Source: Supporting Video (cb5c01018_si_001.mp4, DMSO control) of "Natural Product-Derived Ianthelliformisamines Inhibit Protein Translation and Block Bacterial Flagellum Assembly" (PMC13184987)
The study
The authors make ianthelliformisamines and derivatives, including Ian-MPD-1, look for the proteins they bind in living bacteria, and test what the compounds do to Escherichia coli, including how the cells move.

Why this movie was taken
It belongs to a microscopy motility assay in which E. coli K12 with and without Ian-MPD-1, and a fliC (flagellin) mutant, are filmed and tracked. This file appears to be the DMSO (vehicle) control; the main text cites the videos in a different order, so the match rests mainly on the supporting file list. Single panel, no sodium bicarbonate added. The bacteria are the small light rods on a grey background. Coloured lines are paths drawn by a Python tracking script, one per bacterium; the colours are not explained and probably only separate the tracks. The paper gives 10 frames per second for 10 s; frame numbers (0 to 98) are printed above the image. No scale bar.

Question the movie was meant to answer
How do individual bacteria move under the vehicle condition, how far and how fast, as a reference for the other conditions?

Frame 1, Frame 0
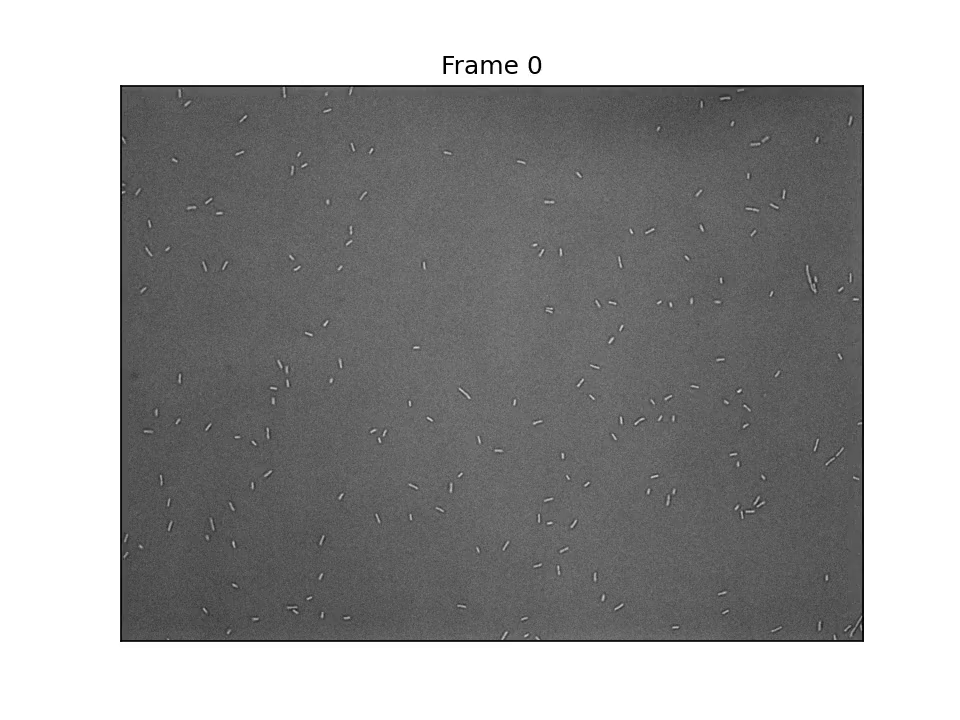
These are Escherichia coli K12 cells, rods that normally swim by turning several long flagella. Each filament is a polymer of flagellin, the fliC product, driven by a rotary motor in the envelope that is powered by protons flowing inward down the proton motive force. In other work, counterclockwise rotation gathers the filaments into a bundle that pushes the cell forward in a run, and when CheY-P switches one or more motors to clockwise the bundle loosens and the cell tumbles to a new heading. Speed therefore reports on filaments, motors and membrane energy together, which is why vehicle-treated cells are needed as the reference for Ian-MPD-1, and a fliC mutant for movement without flagellar propulsion.

At this moment the population is well dispersed, with well over a hundred cells, mostly single short rods. A few are much longer or lie end to end, probably cells near division or unseparated daughters, and a few sit in small groups. The rods point in all directions, so no shared heading is evident. Most are sharply in focus, so they probably lie in a thin layer near the glass. Flagella are too thin to see here, and with no tracks yet, one frame cannot tell swimmers from stuck or drifting cells.

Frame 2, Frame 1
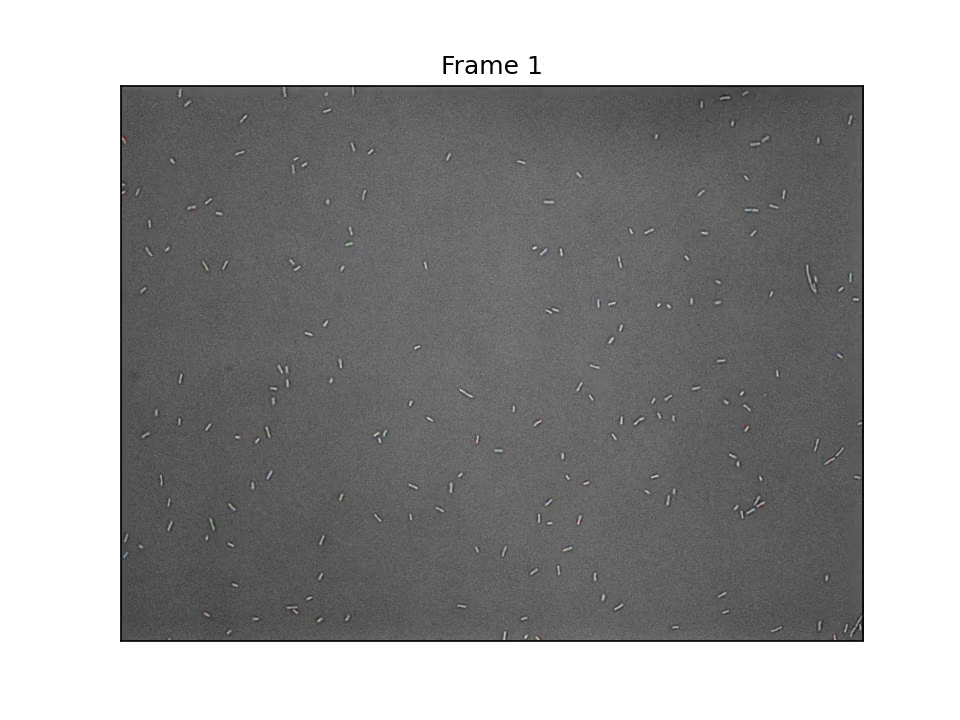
Most cells barely shift over this first step, nominally 0.1 s. About four in five move less than a quarter of a body length, while roughly a fifth swing by more than 20 degrees; one rod above the middle of the field turns from nearly level to steep almost on the spot. Two rods lying side by side in the upper middle shift until they are nearly end to end. The long cell near the centre hardly moves.

Rotational diffusion could explain many of these swings, because an estimate for a free rod 2 µm long gives roughly 15 degrees in 0.1 s. The largest may reflect motor-driven turning, such as a tumble or a cell pivoting on a flagellum stuck to the glass. In other work, E. coli runs at about 20 µm/s [PMC3329434], roughly a body length per step. Only a few rods shift that far, including one near the top and one just right of centre, so fast runs do not dominate this interval. The first short track marks are still too brief to separate propulsion from diffusion or drift.

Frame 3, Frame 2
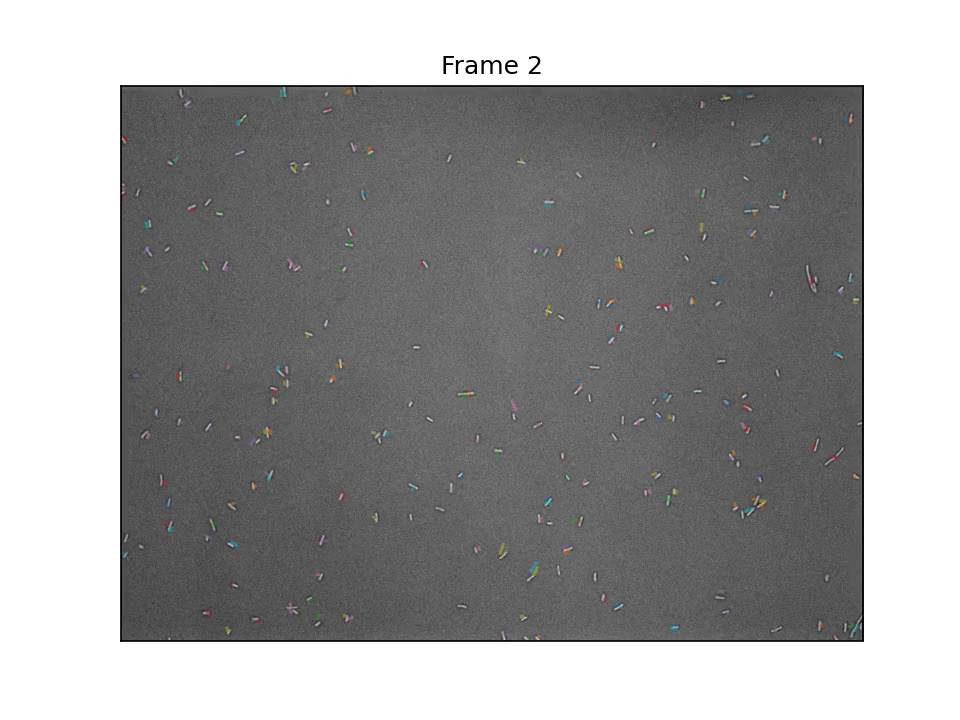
At least one bacterium now looks propelled. A single short rod just right of the field's centre advances about one body length along its own long axis, and it made a similar, nearly straight step before that. Two steps in line with the body are what a flagellar bundle would produce, at roughly the run speed expected from other work if the cell is about 2 µm long, although two steps remain thin evidence. Many neighbours, including the very long rod at the right, stay in place, but cells stuck to the glass would do so even in a current, so drift is not excluded. The two rods that lay together in the upper middle now part: one stays while the other moves about a body length away, so one is probably held and the other free.

Other cells mostly stay near one spot, and some reorient. The long cell near the centre, nearly still in the last step, swings about 30 degrees to lie level while its middle stays put. Rotational drag rises steeply with length, so this is large for thermal motion in 0.1 s; its motors, or a current acting on it, probably contribute. Thus a short track need not mean inactive motors.

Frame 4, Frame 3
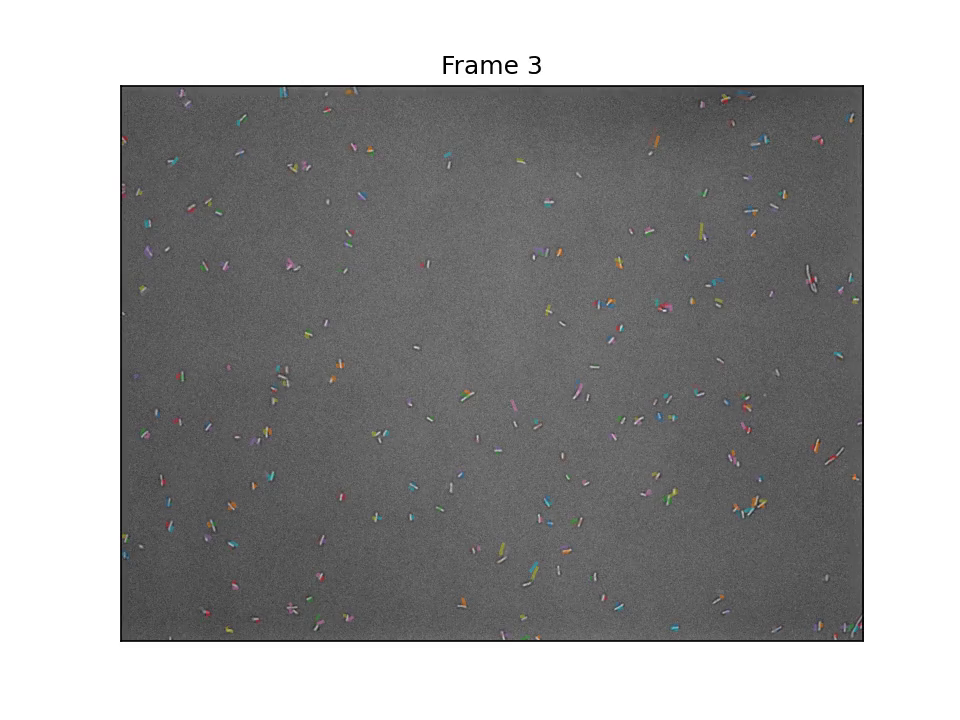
A small subset of bacteria is now sustaining directed travel. The single rod just right of centre goes forward by roughly another body length, its third step on much the same line. A rod near the top, right of the midline, advances about as far and lengthens a nearly straight track, and another low in the field does likewise. Steps this long exceed what diffusion gives in 0.1 s, so bundled flagella are probably contributing. All three head toward the lower edge, however, so a shared current that leaves glass-bound neighbours behind could add to their speed.

Lower down on the same side, a rod that has stayed near one spot flips its tilt. That could be a tumble, with motors switching to clockwise and opening the bundle, but a brief surface snag or rotational diffusion could look the same.

The long central cell swings again, by about 30 degrees around a nearly fixed middle, which strengthens the case for something stronger than thermal motion, either its motors or the surrounding flow. Most other rods turn or stay in place, and the very long rod at the right remains still.

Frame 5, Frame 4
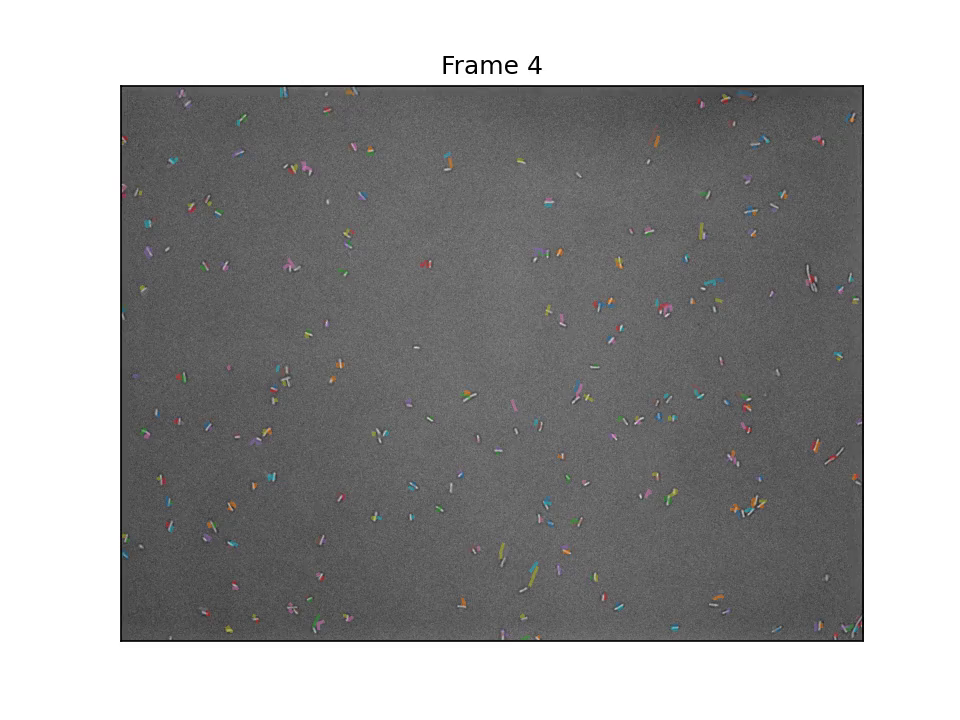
Several bacteria keep advancing while most stay near one spot. The rod just right of centre takes a fourth step of about a body length on the same line and close to its own axis, and the one near the top also extends its straight path. Steady, axis-aligned travel fits a flagellar bundle held together by counterclockwise motors.

Drift probably adds to swimming. Of 17 cells that have moved faster than about a third of a body length per step so far, 16 went toward the lower edge, although swimmers released at random headings should spread in all directions. One lower rod moves obliquely to its own axis, as a carried cell can and a simple run cannot. Longer tracks should separate the two.

Elsewhere, a rod right of centre swings from shallow to steep with little displacement, through tumbling, pivoting on the glass or rotational diffusion. The long central cell now barely turns, so its rotation is intermittent, weakening the case for steady motor-driven spinning.

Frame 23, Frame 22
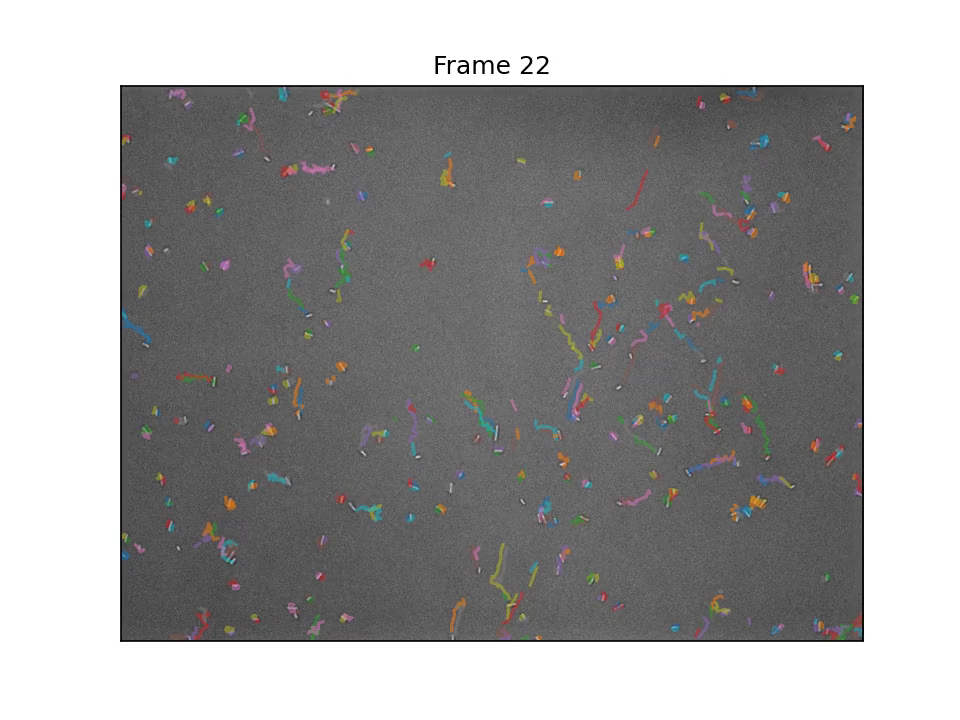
The population has split more clearly into confined cells and travellers over these nominal 1.8 s. About seven in ten bacteria end within one body length of where they began, as expected if they are held at the glass or jiggling without net propulsion. Of 37 that moved more than 2.5 body lengths, 36 ended nearer the lower edge, so a shared drift carries the unattached cells. They average about 2.5 body lengths per second in that direction, or 5 µm/s if a cell is 2 µm long. The long central cell shows this drift well: it has shifted five to six ordinary body lengths, with its body lying across its path for much of the way.

Swimming adds to drift in some cells. The runner near the top kept about a body length per frame until frame 18, close to 20 µm/s, then stopped abruptly as its body swung from steep to level, perhaps a tumble or a snag on the glass. One swimmer near the bottom bent its path sharply between two fairly straight legs as its body turned, a good candidate for a run, tumble and new run.

The two early runners' tracks are broken into short pieces although both cells remain in view, so track length underestimates their travel.

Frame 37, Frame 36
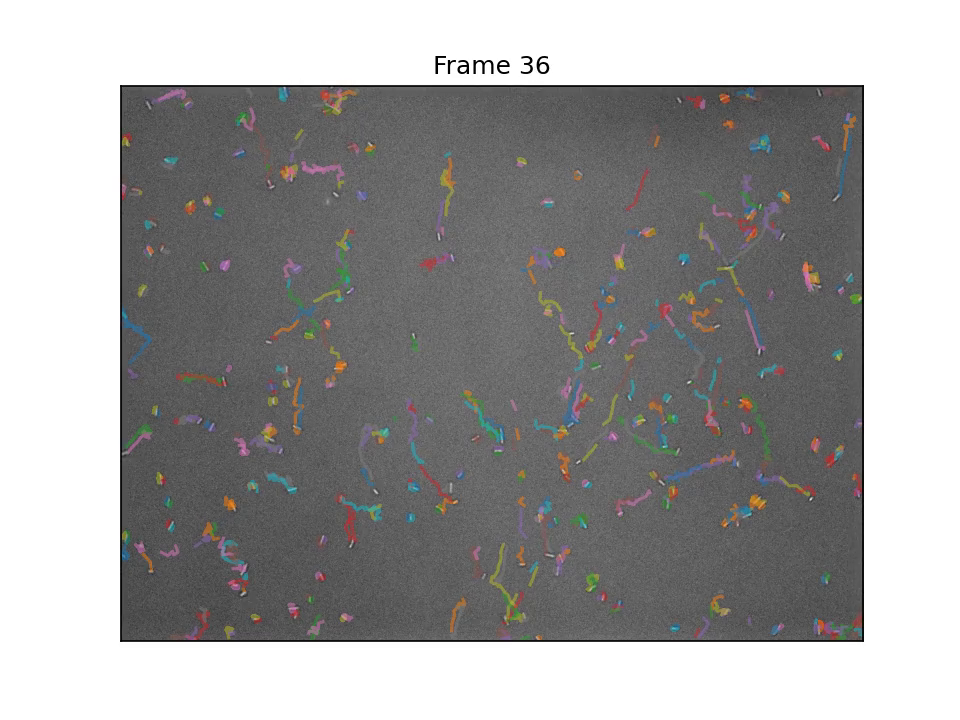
A minority of bacteria keep travelling while most remain beside compact tracks, so this control population is still a mixture of moving and confined cells after nominally another 1.4 s. All but one of 28 cells that moved more than 2.5 body lengths ended nearer the lower edge, and they drift on average at a pace much like before. At the upper right margin a cell first lies across its path, then turns into line with it and speeds up to most of a body length per frame, as a newly formed flagellar bundle pushing with the current would produce. Right of centre, another makes a nearly straight path of about nine body lengths, although early on its body lies nearly level across that path, then slows almost to a halt, perhaps by snagging on the glass or losing thrust.

At the left margin, a cell whose path had led inward now heads back to the edge and leaves the field. A tumble could have redirected it, but its body lies across the new leg rather than along it, so drift or a surface collision fits at least as well.

The paths diverge to both sides, so swimming probably adds to drift, and net displacement alone would overstate motor output. The long central cell has advanced only slightly.

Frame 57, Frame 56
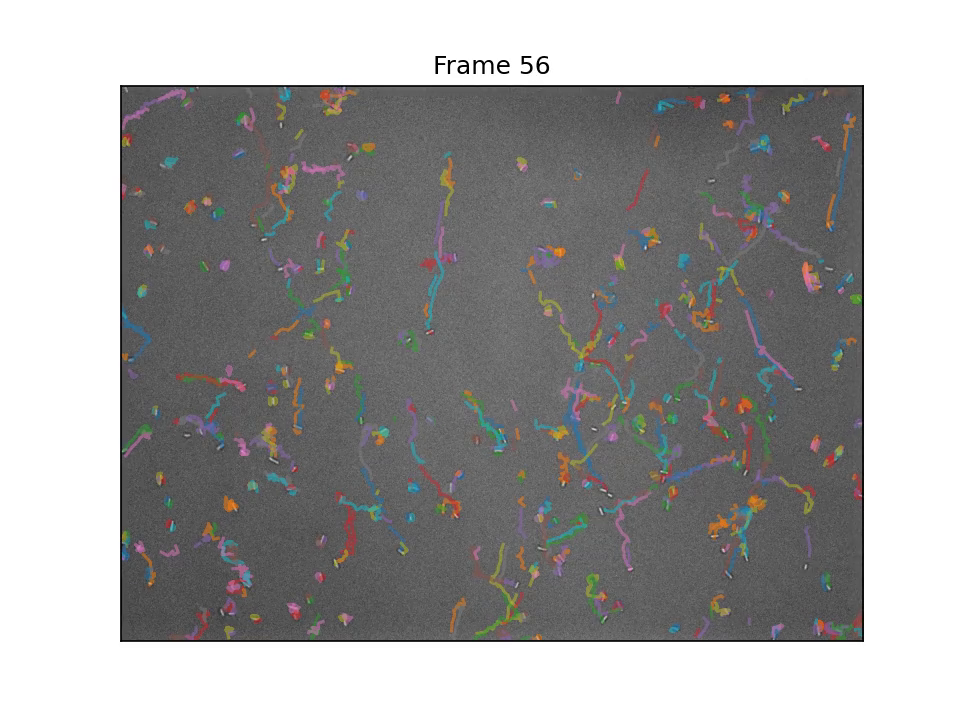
Some cells resume travel after stopping, so a halt can be reversible. The runner right of the field's centre has moved on six to seven body lengths from where its path ended, past a small knot in the track and at a heading about 25 degrees different. Motors that re-formed a bundle could do this, but its body lies across or oblique to the new path in several frames, so release from a snag followed by drift fits at least as well.

Above the centre, another traveller has covered about twelve body lengths in these nominal 2 s, about 12 µm/s if a cell is 2 µm long, nearly straight toward the lower edge. Travellers average only about five body lengths over the same interval, so this cell is probably swimming with the current, unless it lies in a faster layer farther from the glass.

All 41 cells that moved more than 2.5 body lengths end nearer the lower edge, as shared drift predicts. Yet below and right of centre one path turns from sideways to steep, and others run obliquely, so cells probably also steer themselves. Many bacteria keep compact tracks, and the long central cell has scarcely moved, so it may now be held at the surface.

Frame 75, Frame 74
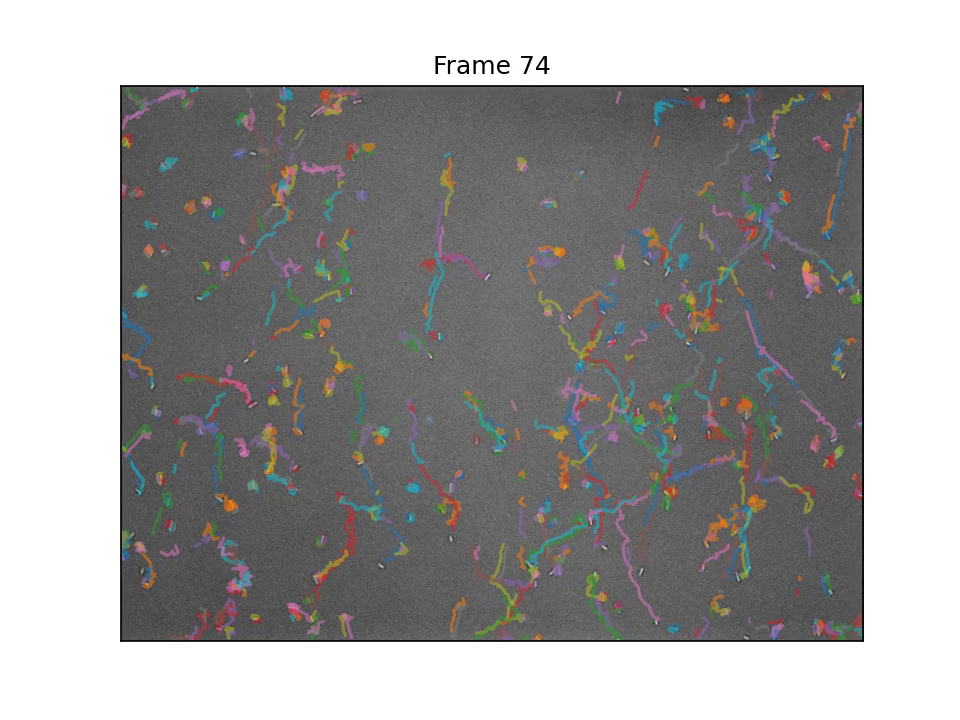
Drift is a major part of what moves the unattached cells, with swimming and reorientation added to it. Over these nominal 1.8 s, the runner right of centre and another traveller lower down each cover roughly eight body lengths. Both shift by a similar amount toward the lower edge, as does a cell making a new, nearly straight path at the left. All 37 cells that moved more than 2.5 body lengths went that way, although independent swimmers should head in all directions.

Active movement remains likely. Near the left margin one cell covers about 18 body lengths, some 20 µm/s if a cell is 2 µm long and several times the average traveller; in its later steps its body points along its path, so it is probably running with the current. Above the centre, a cell leaves a knotted track and travels about five body lengths mostly sideways, perhaps after its bundle formed or it came off the glass. Travellers close to one another do not share such sideways motion, which an uneven flow would tend to produce. Many cells keep compact tracks, so surface-held bacteria still make up much of this reference population.

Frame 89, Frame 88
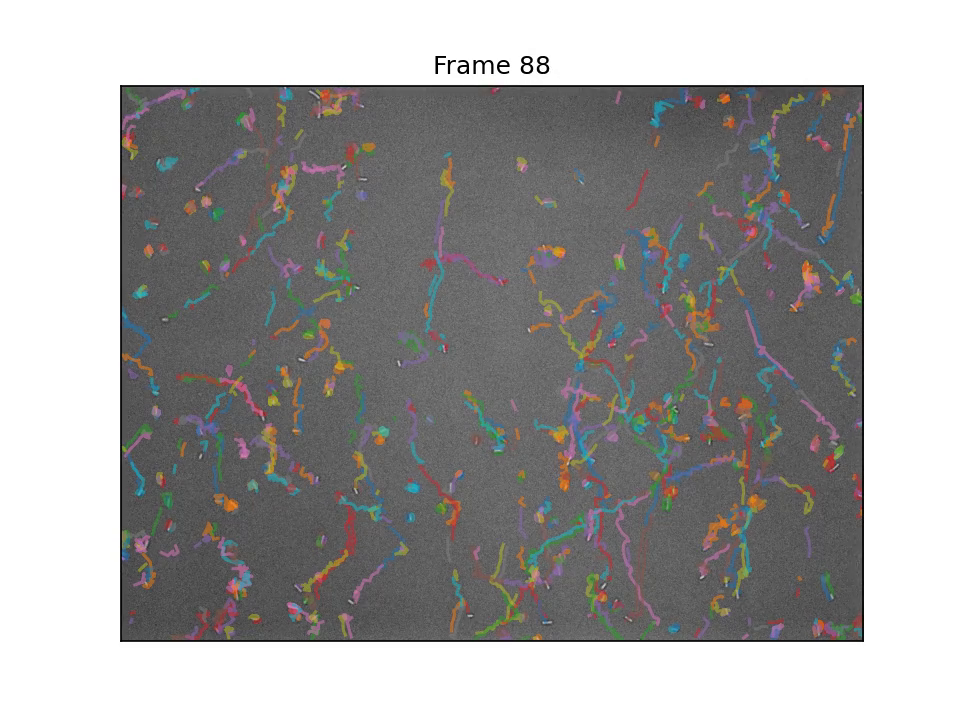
Unattached bacteria still carry the shared drift, but several now add clear sideways travel or extra speed, so some propulsion probably persists. Over this nominal 1.4 s, a cell below the field's centre covers eight to ten body lengths almost straight toward the lower edge, as drift alone or a run with the flow could produce. Well left of centre, another moves about a body length per frame from frame 80, much faster than the average traveller, and lies along its path at several points, which suggests a run with the current. A rod at the upper left and others above and left of the centre move obliquely or largely sideways, at different rates. Bundled flagella could drive these cells across the current; nearby travellers do not move sideways together, so uneven flow explains this less well.

Left of the lower centre, a lengthening path shows two fairly straight legs joined by a turn of about 70 degrees. The cell had waited at that corner for well over a second, whereas tumbles in other work average 0.14 s [PMC3329434], and its body lies across the new leg, so a snag and release into the drift is more likely than a tumble. The cell above the centre that left its knotted track gains only about three more body lengths, so its thrust was brief or glass drag has slowed it. Most compact tracks barely change, and surface-held cells remain common.

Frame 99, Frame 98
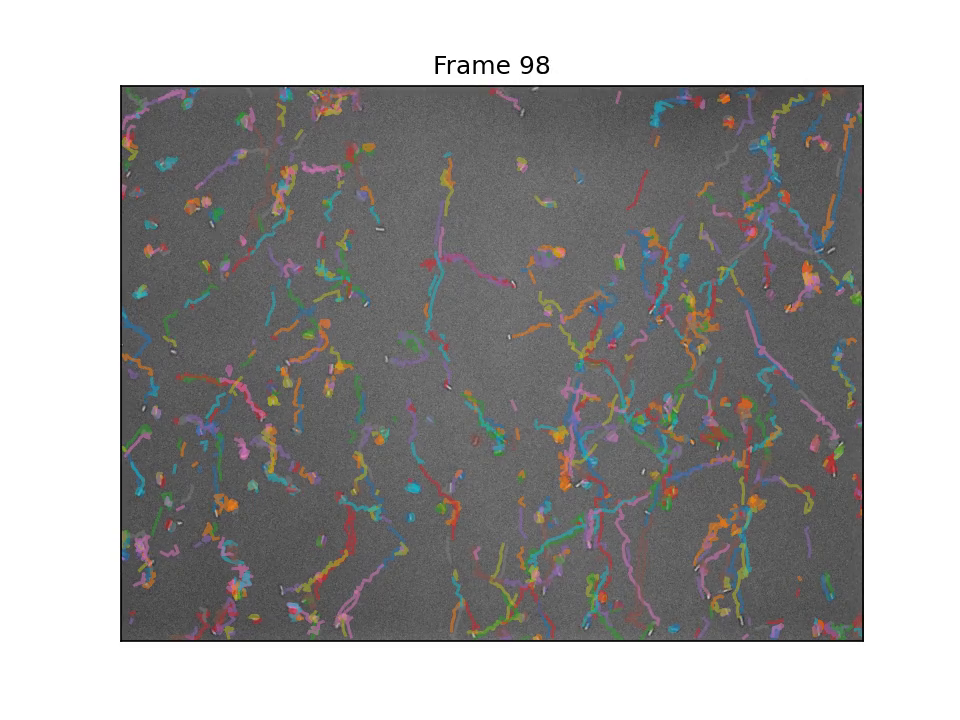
Drift, propulsion and surface holding still act together on this population in its last nominal second. Just above the field's centre, one rod extends its path about two to three body lengths, mostly sideways. That is several micrometres if a cell is 2 µm long, whereas diffusion of a cell this size typically gives about 1 µm, so flagellar thrust is likely, though uneven flow could contribute. At the upper left, a cell that had been moving obliquely turns toward the lower edge, perhaps after a tumble or because thrust stopped and the current took over.

Well left of centre, the fast cell keeps going, covering about nine body lengths toward the lower edge, close to 20 µm/s, and for much of the way its body points along its path, so it is probably still running with the drift. Nearer the centre on that side, another travels about five body lengths the same way, which drift could largely explain. All 12 cells that moved more than 2.5 body lengths went toward the lower edge, while about four in five stayed within one.

As a reference, this control is therefore mixed, with few clear fast runs. Drift-corrected speeds and the fliC mutant are needed to isolate motor-driven swimming.

